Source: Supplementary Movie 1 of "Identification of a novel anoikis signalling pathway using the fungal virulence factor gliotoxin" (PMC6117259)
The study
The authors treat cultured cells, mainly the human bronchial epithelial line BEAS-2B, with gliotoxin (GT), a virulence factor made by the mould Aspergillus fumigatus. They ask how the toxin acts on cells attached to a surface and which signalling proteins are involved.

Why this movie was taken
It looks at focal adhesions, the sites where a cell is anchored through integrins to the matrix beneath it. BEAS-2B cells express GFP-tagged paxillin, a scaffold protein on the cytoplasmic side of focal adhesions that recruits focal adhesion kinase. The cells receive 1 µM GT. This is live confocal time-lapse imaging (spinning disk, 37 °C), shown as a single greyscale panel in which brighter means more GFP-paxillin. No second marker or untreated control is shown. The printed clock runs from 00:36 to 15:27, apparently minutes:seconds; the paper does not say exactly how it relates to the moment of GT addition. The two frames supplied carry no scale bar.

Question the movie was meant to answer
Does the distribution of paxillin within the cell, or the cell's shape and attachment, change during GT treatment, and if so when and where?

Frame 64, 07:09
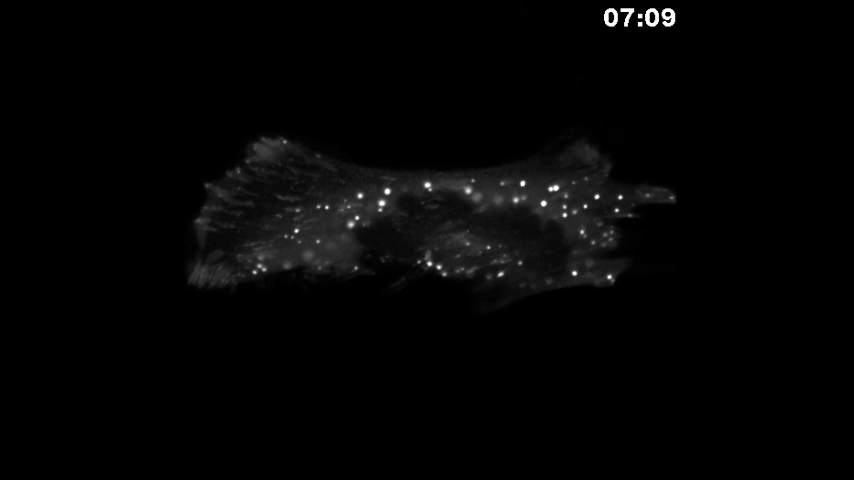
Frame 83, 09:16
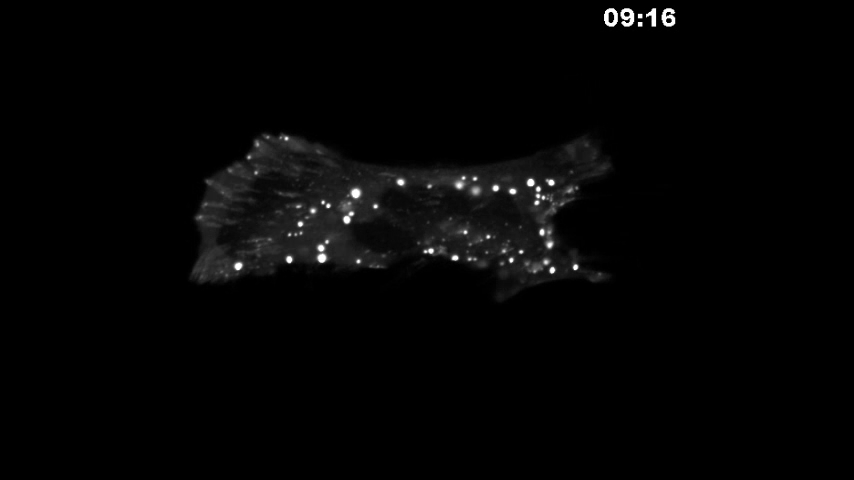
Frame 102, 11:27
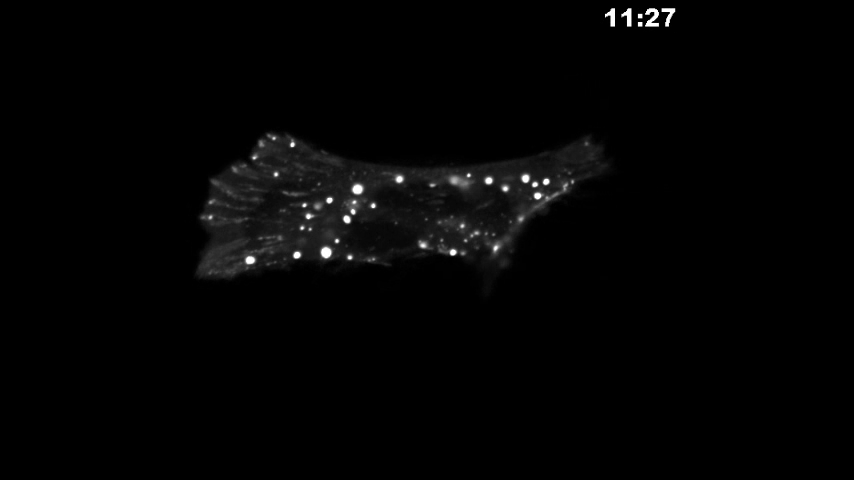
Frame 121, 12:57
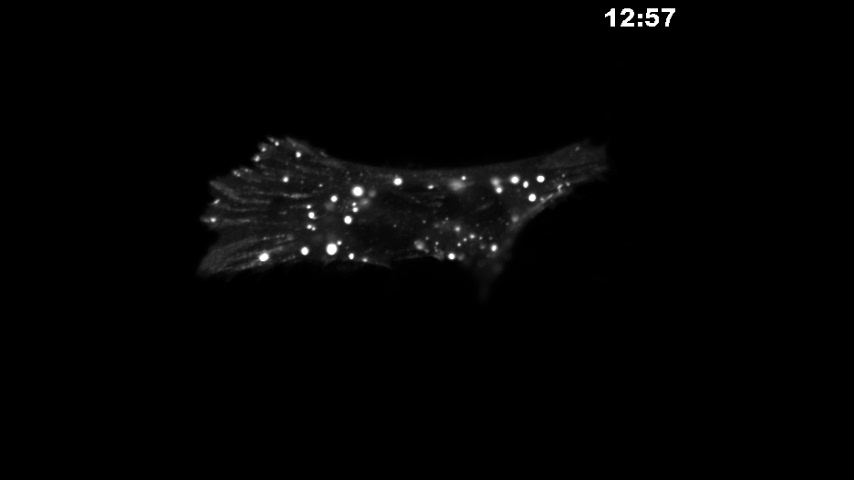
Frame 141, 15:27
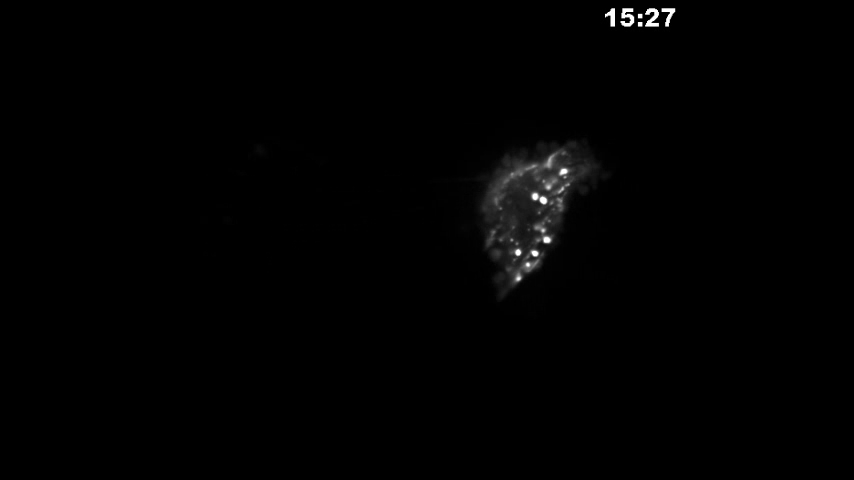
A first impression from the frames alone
The cytoplasm loses contrast with the paxillin-excluding compartments as the bodies grow, suggesting real depletion of soluble paxillin. Seen: until 05:39 the compartments stand out sharply against brighter cytoplasm. From about 08:45 their lobes are nearly lost because the surrounding cytoplasm looks almost as dark, while bodies and fan streaks stay distinct. Simple linear rescaling would dim both sides without abolishing their ratio. Inference: the soluble pool may be feeding the bodies, which differs from the authors' idea of transfer mainly from adhesions. Black-level clipping, thinning cytoplasm and focus drift could mimic this.

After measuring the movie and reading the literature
Bright paxillin bodies draw on smooth cell signal
In the single toxin-treated cell filmed, round bodies come to hold about a quarter of the imaged paxillin signal at the expense of smooth, non-adhesion signal while the anchor-site streaks lose little, so the free pool probably feeds them, though the fading contrast that prompted the idea is a poor measure of it.

The tests that would settle this, photoactivating paxillin in adhesions and in cytosol separately, or raw z-stacks with an untreated control, cannot be run here. Everything below comes from one cell in one movie.

The source paper says gliotoxin moves paxillin from adhesions onto endosomes. The first reader saw cytoplasm fade against paxillin-excluding compartments and suspected the dissolved pool feeds the bright bodies.

The fading is real around two of three compartments, but later and weaker than described: cytoplasm is about five times brighter than the left compartment until 07:39, about four times around 08:09-10:27, and 2.6-2.8 times late. The frame named as onset, 08:45, is transiently dim or defocused. The drop at 05:09 is display rescaling.

The fading is also a poor test of depletion. The left ratio was already 2.8 at 00:36, before bodies existed, and rose when under-body adhesions left focus. Focus or shape change can therefore produce the late value. Nor is loss uniform: per unit area, smooth signal falls about 18% in the cell body, rises about 50% in the fan, and barely changes over the left half.

Asking where the light sits is a better test. In the left half, bodies rise from 3.9% at 04:39 to 26% at 11:57, smooth signal falls from 86.5% to 65.9%, and fine structure including adhesion streaks goes from 9.6% to 8.1%. Five of five measurement settings agree. The early focus drift that nearly doubled the contrast ratio left the smooth share unchanged (88.6, 88.7%), so shares resist that artefact. In the cell-body strip from 05:39 to 11:57, bodies gain 206k display units while smooth signal loses 215k and fine structure 18k. Adhesions do lose some signal, under the body and at the retracting right end, but this equals 9-15% of the gain. Early bodies are no closer to adhesion streaks than chance (38-86 bodies per image).

Seen: signal shifts from smooth to round. Inferred: smooth means soluble paxillin, and one slice represents the cell. Untested: whether bodies are condensates, aggregates or endosome coats, and whether molecules pass through adhesions, which rapid exchange permits (PMC4040925).

The paper shows the diffuse loss in Fig. 4a without measuring it; a 16 min cell in Suppl. Fig. 6B keeps diffuse signal, so I claim nothing beyond this cell. The nearest opened paper, PMC3460167, already shows mainly cytoplasmic GFP-paxillin moving rapidly into new foci after ATP. What is left is the bookkeeping under gliotoxin.

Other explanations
1) Focus or shape change as main cause of the contrast loss: about 65% (compatible with the main explanation, which concerns where body signal comes from). For: same ratio at 00:36 before bodies; correlation with streak sharpness, n=9 images; upper compartment unaffected; fan smooth signal rises. Against: the same kind of focus change did not alter pool shares; streak/cytoplasm ratio ends at 0.7-1.0 against 0.28 at 00:36.
2) Adhesions as main source (authors' model): about 20%. For: under-body and right-end fine structure declines; rapid exchange could hide flux through adhesions; 8-29 early bodies lie within 3 px of streaks. Against: the decline equals 9-15% of the gain; fan streaks do not empty; bodies not enriched near streaks.
3) Bleaching, leakage or degradation of the smooth pool, bodies only resisting: about 10%. Against: bodies rise in display units (48k to 254k in the cell-body strip) with near-constant local total. The Fig. 8 legend says paxillin is degraded; no sign of net loss in that strip.
4) Display scaling or clipping: about 5% for the late shift; it does explain 05:09. Compartments read 8-10, above the floor.

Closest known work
Nearest: PMC3460167 (opened, passages read): in ATP-treated osteoblasts most GFP-paxillin is cytoplasmic, a minor fraction in adhesions, and it moves within about 100 s into new foci. Same: rapid move of a mainly cytoplasmic protein into new foci. Differs: dorsal membrane protrusions, transient, no toxin, no pool accounting in the passages read.
PMC12201949 (opened, passages read): p130Cas droplets recruit paxillin and FAK, fuse, and co-emerge from adhesions. Differs: no toxin; adhesion-derived.
PMC5458201 (opened, passages read): Y118-phospho-paxillin in autophagic puncta after Rab7 knockdown or chloroquine.
PMC4040925 (opened, passages read): adhesion proteins pre-assembled in cytosol and exchanged symmetrically; makes a soluble source plausible and flux through adhesions hard to exclude.
PMC6117259 (source, passages read): same cell, opposite attribution.
Abstract only: PMC6591310 (gliotoxin, cofilin), PMC10500201 (gliotoxin as zinc chelator).
Left as new: pool bookkeeping for gliotoxin-induced paxillin bodies in one cell, pointing to smooth signal rather than adhesions.

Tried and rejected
Compartment boxes that drifted outside the cell replaced; right-compartment values after f95 discarded.
Classifier that merged bodies with streaks and wide blob detector that took lamella patches replaced by small round blobs with an isotropy test and body-free floor. The floor is still high in the fan (9-12%, adhesion tips), so the fan body share is not used.
Shares from checks differ by up to about 1 point because a check splits a whole-cell detection.
Depletion at 05:09 rejected (rescaling). Onset at 08:45 rejected (dim or defocused frame).
Birth of bodies near adhesions: no enrichment found. The interval for random points is wide, so a modest bias is not excluded.
Zinc loss from paxillin LIM domains considered; nothing here tests it.

